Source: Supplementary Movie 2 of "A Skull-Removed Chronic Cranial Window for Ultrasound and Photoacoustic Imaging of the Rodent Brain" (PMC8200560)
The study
The authors remove the top of a mouse's skull, suture the scalp back over the opening and let it heal, then test this hidden window for ultrasound and photoacoustic (PA) imaging of the living brain.

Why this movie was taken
It is part of a functional test under light anaesthesia (1% isoflurane). The left forepaw was nipped with tweezers; companion movies show no stimulation and right forepaw stimulation. One panel shows a coronal plane labelled midbrain, imaged with a ring ultrasound detector and 850 nm laser pulses at 10 Hz. Grey is the structural PA image (light absorption, chiefly by blood at vessels). The overlay, black through red and yellow to white, is the fractional change in PA signal (0 to 16%) relative to images without stimulation. Frames with breathing motion were removed. No clock or stimulus mark is described, and the text does not say which image side is the animal's left. Scale bar 3 mm.

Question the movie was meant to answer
Does the PA signal in this plane change with left forepaw stimulation, and if so where, when and by how much?

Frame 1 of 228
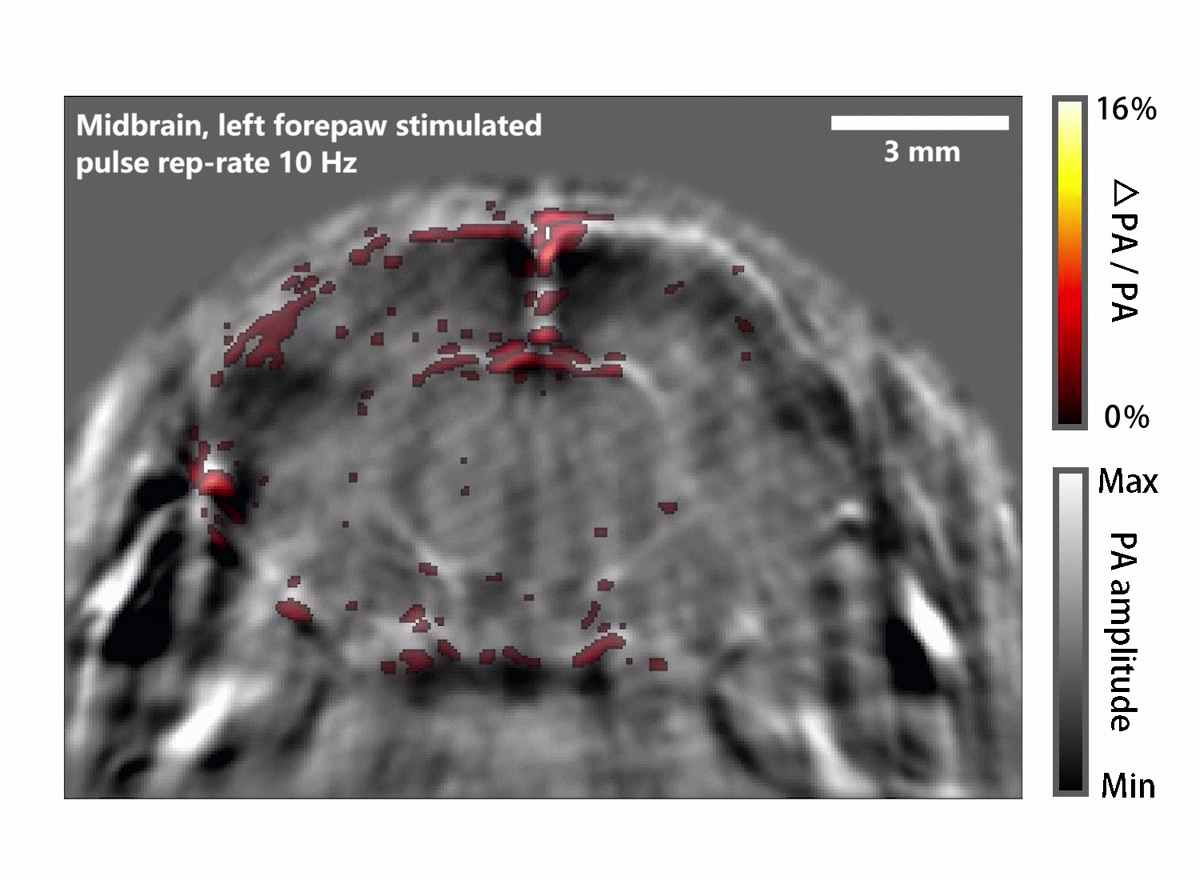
The system is a mouse brain and its blood supply, seen in coronal section under a healed scalp with no bone above it. At 850 nm haemoglobin supplies most of the contrast, and its oxygenated form absorbs more strongly, so a rise can mean more blood, more oxygenated blood, or both. From other work, forepaw input crosses the midline and reaches the opposite somatosensory cortex through the thalamus. Active neurons and astrocytes there dilate arterioles, and the inflow outpaces oxygen use within seconds. The nip tests whether that coupling survives light isoflurane. Being noxious, it could also raise blood pressure or arousal and so affect vessels brain-wide.

Already in this first frame, blood signal sits slightly above reference, mostly at the low end of the scale. The strongest rises follow large vessels: the dorsal midline, probably the superior sagittal sinus, the midline column and arched vessels beneath it, a lateral vessel, and vessels at the brain base. One hemisphere's dorsolateral cortex carries a coherent patch, while its counterpart has only specks; the deep tissue is nearly silent. With no stimulus mark or known laterality, I cannot call that patch a contralateral response. Baseline vascular fluctuation could explain it, and slight motion could mimic changes at vessel edges.

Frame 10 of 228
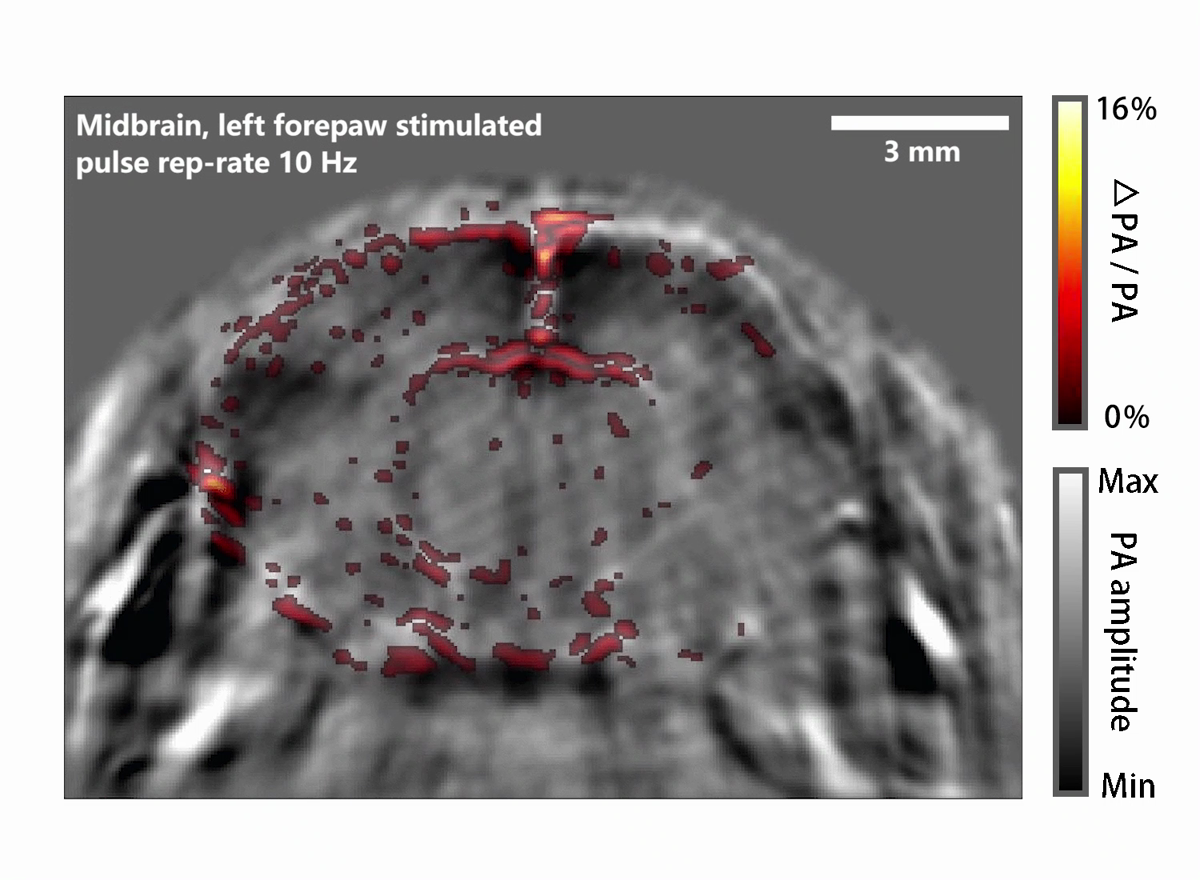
Blood signal is building in every raised bed at once, so the gain is shared across the section rather than confined to one patch of cortex. Over two new images the raised area grows from about 7.5 to 13 mm². The probable superior sagittal sinus and the one-sided lateral vessel climb from roughly 7% to 10%, the arched vessels fill into a nearly continuous band spanning the midline, and patches along the brain base more than double in area. More blood volume or better-oxygenated blood could produce this, and the midline-spanning pattern fits a shared rise in flow or pressure better than a single activated forepaw area.

The dorsolateral cortical patch thins to specks and then returns as a string near the surface, covering more cortex than at the start. It therefore joins the rise but fluctuates as it does so. The opposite cortex gains only small spots and the lateral vessel intensifies on one side only, so the rise is not symmetrical. The arch's paired bands lie on its bright core and dark borders, as a stronger PA signal from the vessels would produce, though movement could add to them. Without a stimulus mark the nip cannot be assigned as the cause.

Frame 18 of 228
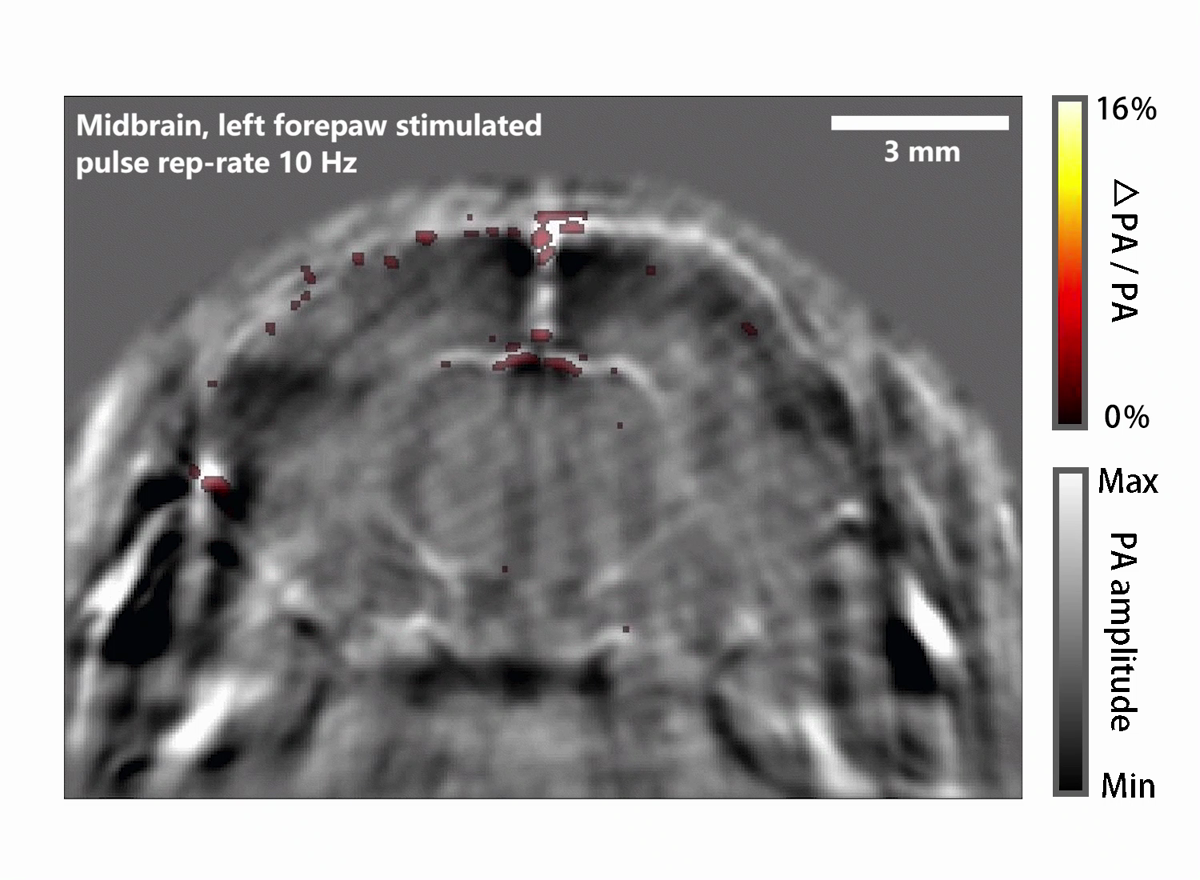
The blood signal falls back toward reference in nearly every vessel at once, so whatever raised it was shared across the section. The gain eases only slightly over most of the interval, then drops from about 11 to 1.5 mm² of raised area between one image and the next. Basal patches vanish and most of the dorsolateral cortical string goes, while the probable superior sagittal sinus, the centre of the arch and the one-sided lateral vessel keep gains of only 2-4%.

Each PA image is held for two or three movie frames, so this is a single step, about 0.1 s at 10 Hz unless breathing frames were removed between. Forepaw-evoked arterial dilation in mice peaks over several seconds and venous dilation is slower still (PMC7317444), so draining vessels should not empty in one step. Laser-energy noise or a resting heartbeat is also a weak explanation, because the companion recording without stimulation never rises above about 1.5%. Movement caused by the nip, a stronger pulse of blood, or a longer hidden gap remain possible, and no focal forepaw response survives the drop.

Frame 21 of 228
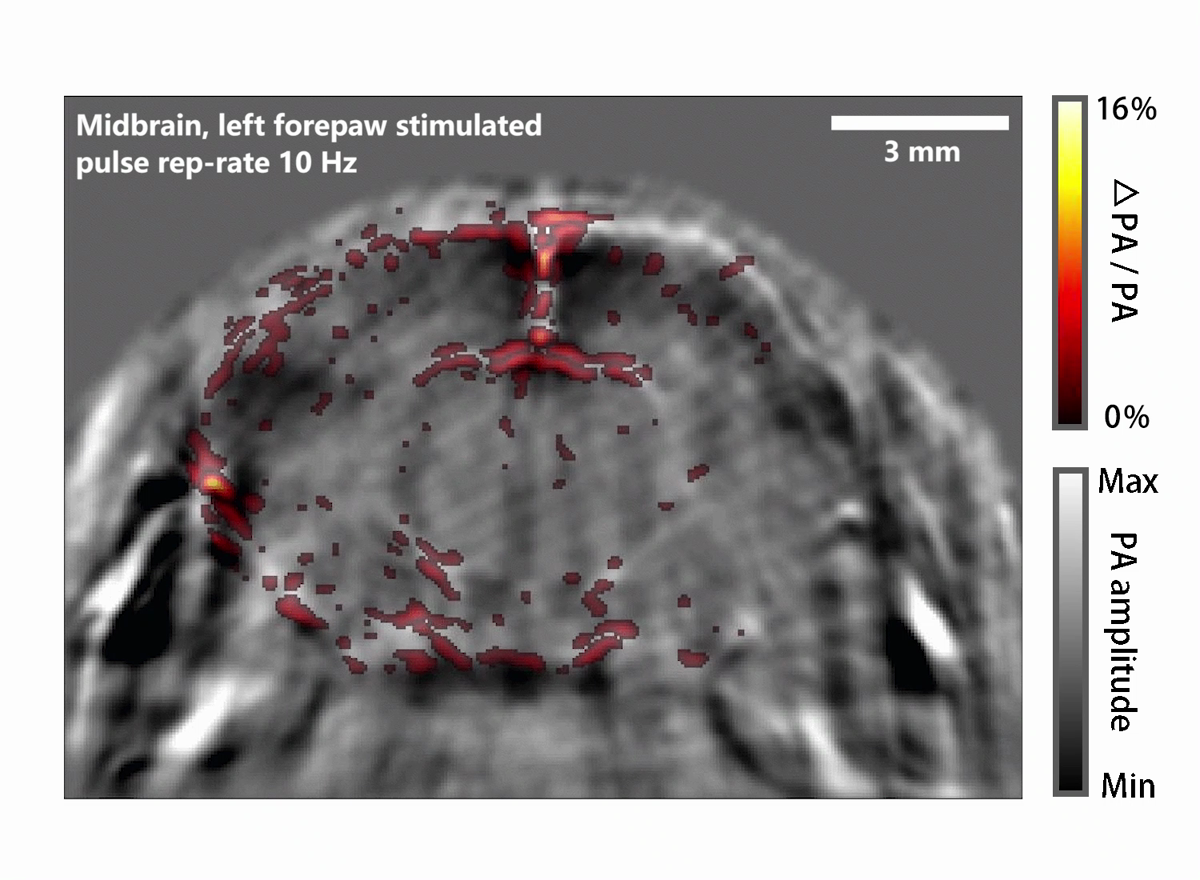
The blood signal rebounds in the same vessels that had just faded, so the dip lasted a single image and should not be read as recovery. The probable sagittal sinus, midline column, arch and basal vessels rise together in the next new image, the sinus to roughly 9-10% and the one-sided lateral vessel to roughly 11%, and the raised area returns to what it was before the dip.

A fall and return over two new images, about 0.2 s without removed frames, is too fast for neurovascular dilation to switch off and on. Heartbeat could shift blood volume this quickly; a mouse heart beats nearly as fast as the 10 Hz pulses, so sampling would distort its rhythm. At rest, however, the companion recording shows nothing near this amplitude, so an ordinary pulse is not enough; a pulse strengthened by the nip, or movement during it, is more plausible.

The same dorsolateral cortical surface returns as a broken band, while the opposite cortex has only spots. That asymmetry recurs, but it rises with the sinus, so it is not yet an independent forepaw response.

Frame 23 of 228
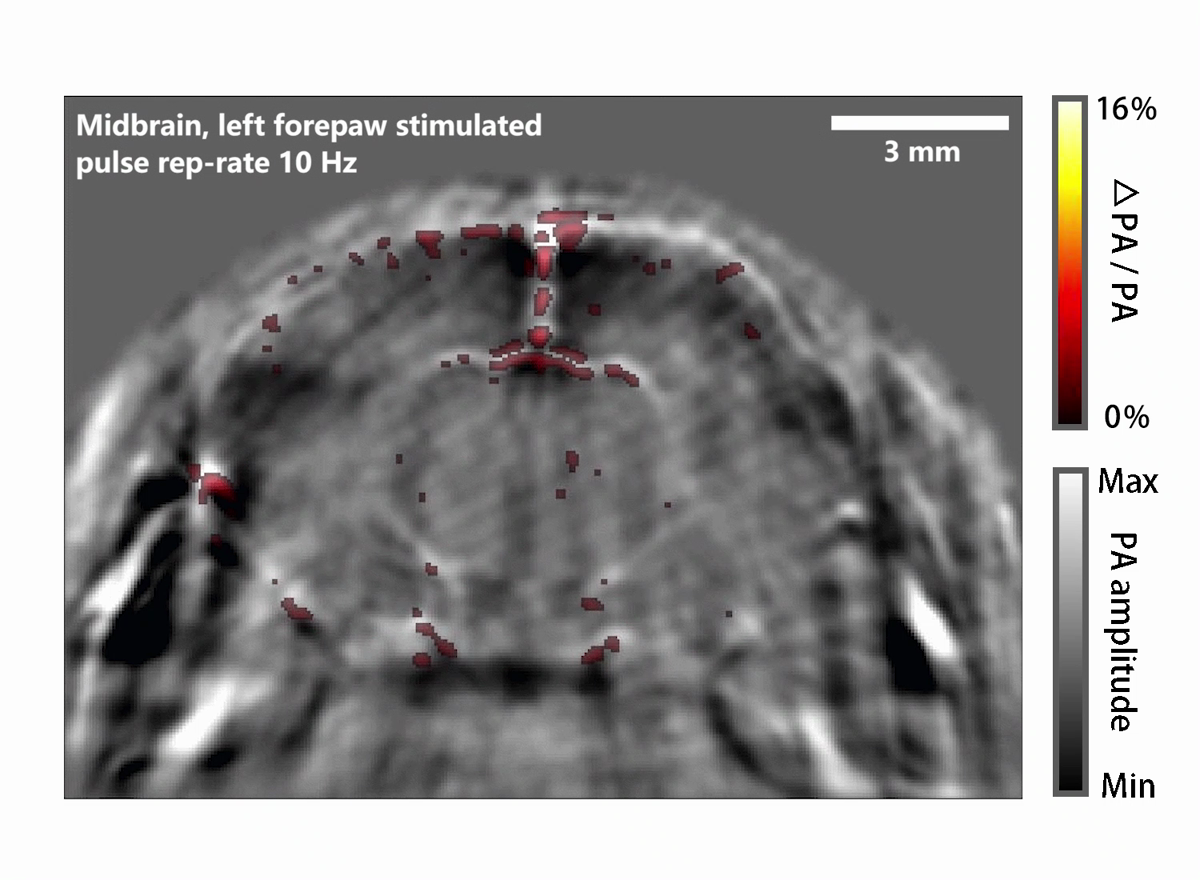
The brain's blood signal drops again in most vessels in the image after its rebound, so the section is fluctuating from one image to the next rather than mounting one rise and recovery. The dorsolateral cortical band breaks down to a few specks, the basal patches shrink and the one-sided lateral vessel falls from roughly 11% to 5-6%. Because that cortical band fades together with distant basal vessels, it still does not behave like an independent forepaw response.

The probable sagittal sinus, midline column and centre of the arch remain raised at roughly 4-6%, as the sinus and arch did more weakly in the earlier dip. A modest, slower gain in midline venous blood volume or oxygenation may therefore underlie the flicker, though strong absorbers would also stay above the display threshold most easily. The fast part is more than resting pulsation or laser noise, which stay below about 1.5% in the unstimulated companion, so movement or a pulse linked to handling the paw is more likely.

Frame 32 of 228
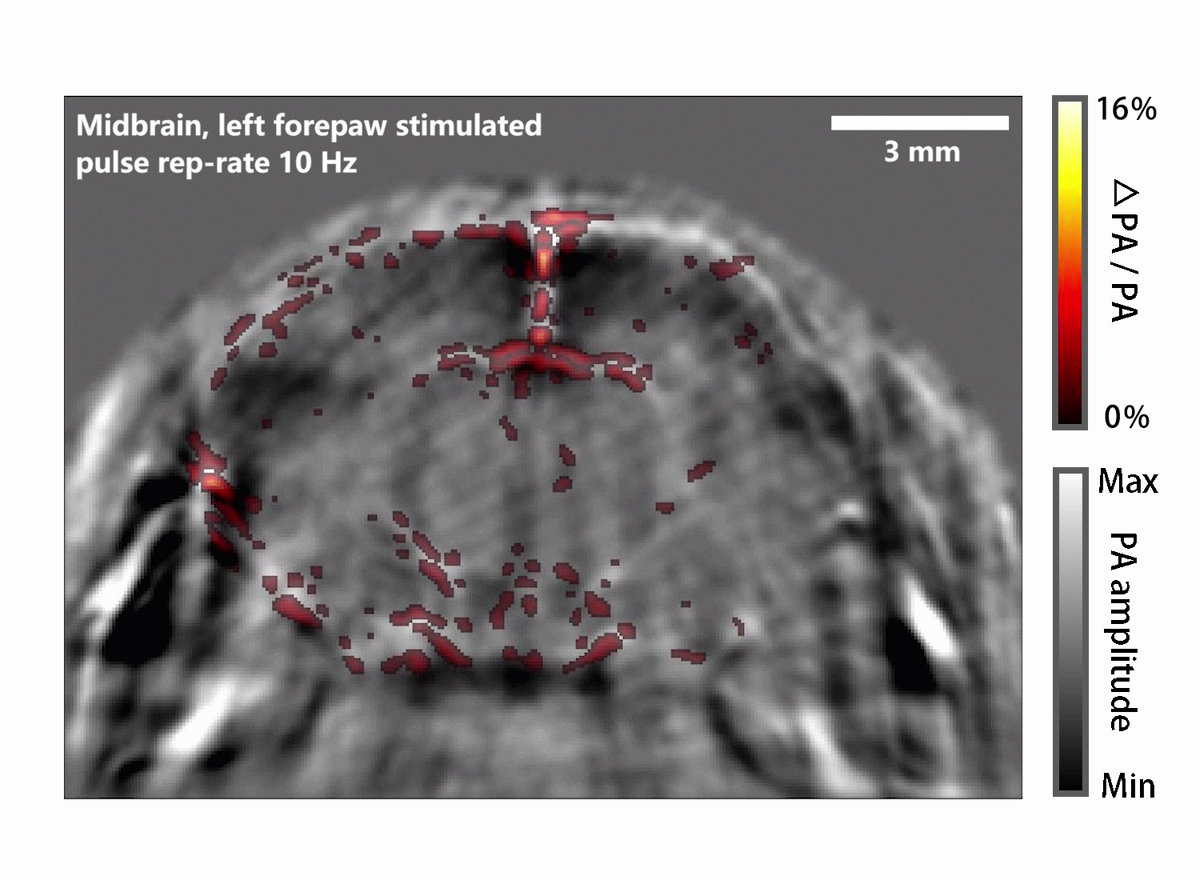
Blood signal across the section sinks further, partly recovers, then jumps in nearly every bed within a single new image. At the low point the probable sagittal sinus and midline column fall to about 3%, which weakens the idea of a slower venous gain beneath the flicker.

The new rise is broad: the midline column and one-sided lateral vessel reach roughly 8-9%, the arch fills across the midline, and patches at the brain base multiply on both sides, including along an oblique line that probably follows a vessel. The dorsolateral cortical string returns more completely than its counterpart, but together with the basal vessels, so it still gives no independent forepaw response.

A noxious pressure or arousal response could raise blood volume this widely, and in isoflurane-anaesthetised mice unilateral paw stimulation does give widespread responses in both hemispheres (PMC6646328). It would need to persist for seconds, however. An onset within one image, perhaps 0.1 s, fits a pulse or a movement linked to the nip better.

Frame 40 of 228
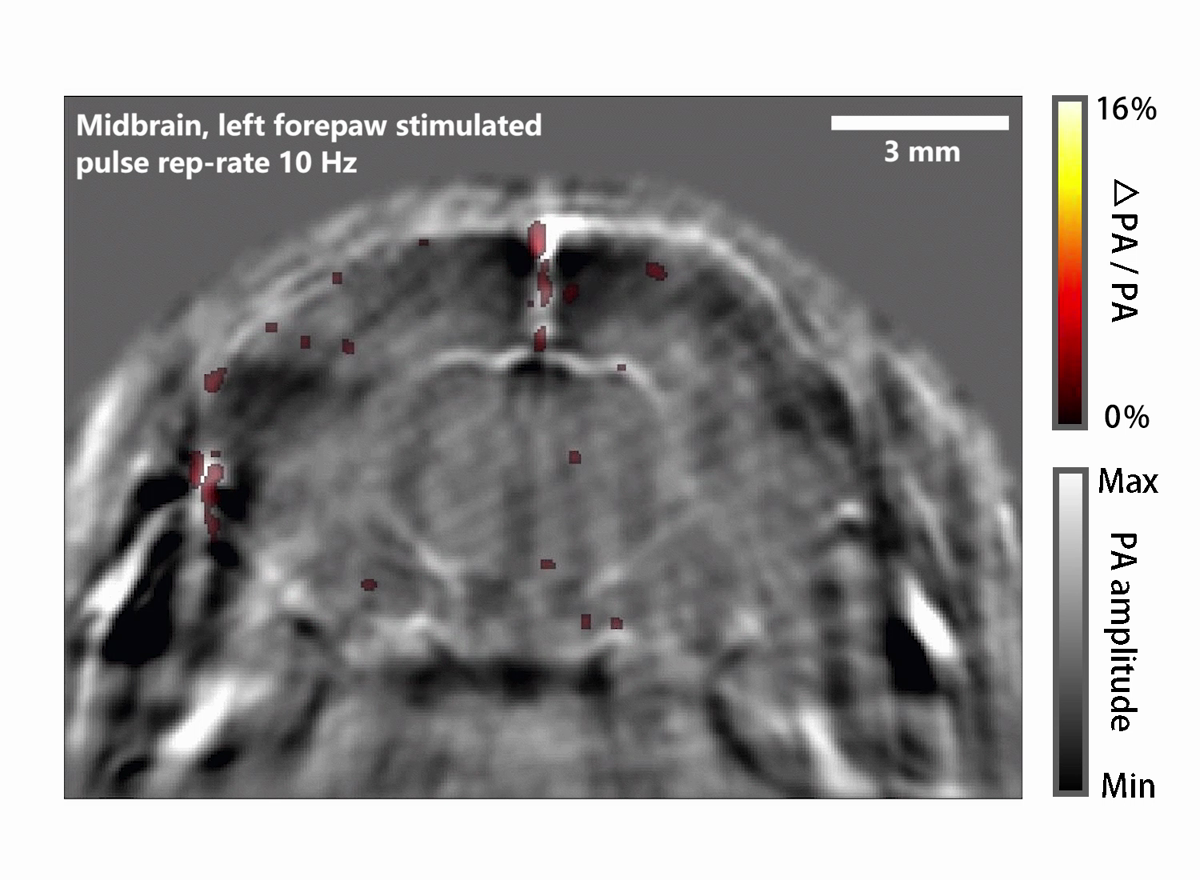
The section's blood signal falls almost to reference over three successive new images, about 0.3 s if none were removed between, so the broad rise did not last as a pressure or arousal response should. The beds fade in sequence rather than all together: basal and deep patches thin first while the probable sagittal sinus and arch hold, then the arch loses most of its signal.

As the arch fades, the dorsolateral cortical string briefly consolidates into an oblong patch, then breaks into specks. This is its first partial separation from the midline vessels, which until now rose and fell with it. Local cortical blood volume could contribute, but neurovascular dilation normally decays more slowly.

The arch loses its half on the opposite side first. Its remnant, the lateral vessel and the oblong cortical patch lie in one hemisphere, and the last sinus signal hugs its edge facing that side. The signal has therefore retreated into one hemisphere, which uniform laser-energy variation cannot do. A one-sided vascular gain or a tilt of the head could. A simple sideways slide is less likely, because the gains follow strongly absorbing vessels rather than one edge of each.

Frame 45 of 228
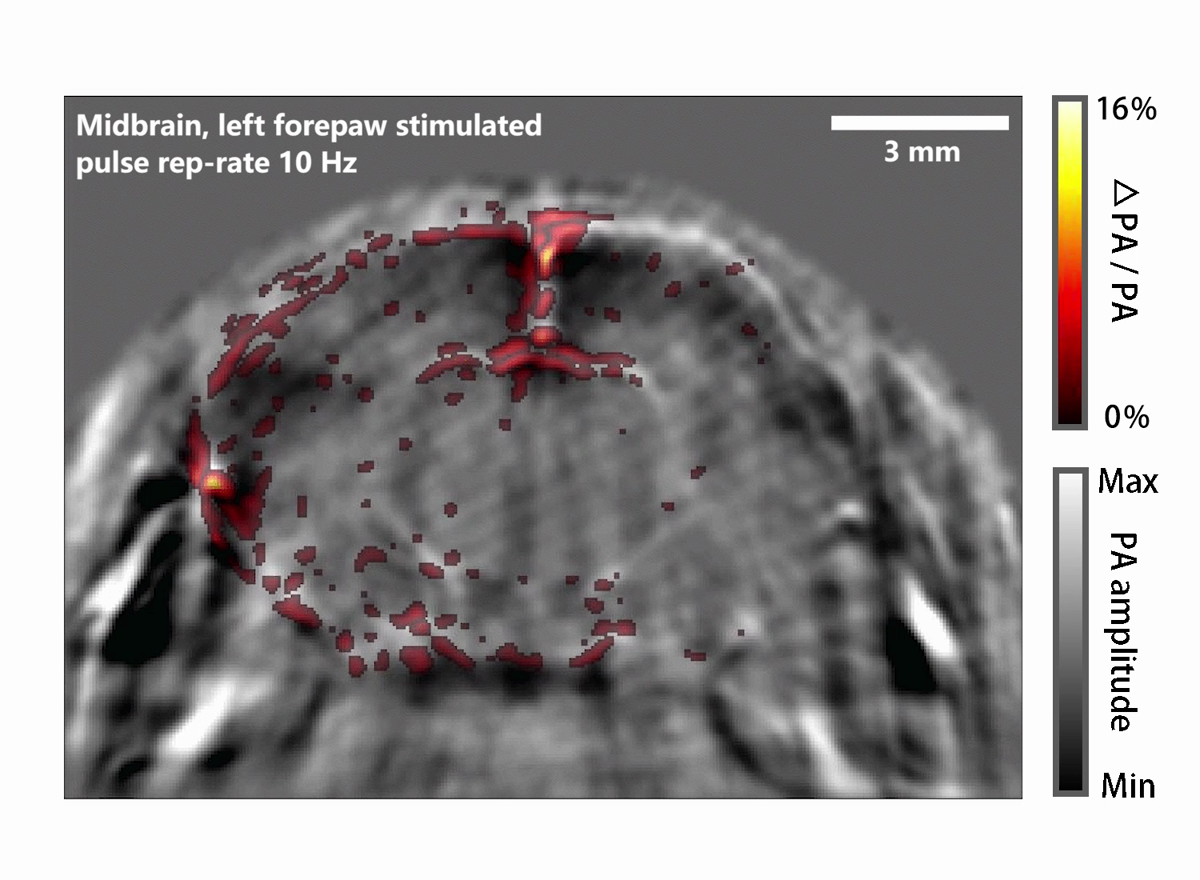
The blood signal rises again across one hemisphere, more strongly and more lopsidedly than before. The probable sagittal sinus, arch, lateral vessel and same-side cortical surface rise first, with scattered basal patches. In the next image the sinus and lateral vessel reach roughly 11%, and nearly continuous cortical strings and basal patches outline that hemisphere. The opposite cortex has only specks, so a uniform change in laser energy explains this poorly.

The favoured side appears to depend on the paw: in the companion recording with the right forepaw nipped, the sinus's other flank and the other hemisphere's dorsal surface gain more, and without stimulation neither hemisphere shows more than traces. A one-sided increase in blood volume or oxygenation is what a paw response could produce, although image left and right are not defined, so I cannot say that it is contralateral. Pulling on a paw could also tilt the head toward one side. The gain follows surface and basal vessels while the tissue between them shows only specks. From other work, the forepaw cortex lies mostly in front of the midbrain, so a hemisphere-wide outline is not its expected signature. The rise took two new images, about 0.2 s, which is early for dilation.

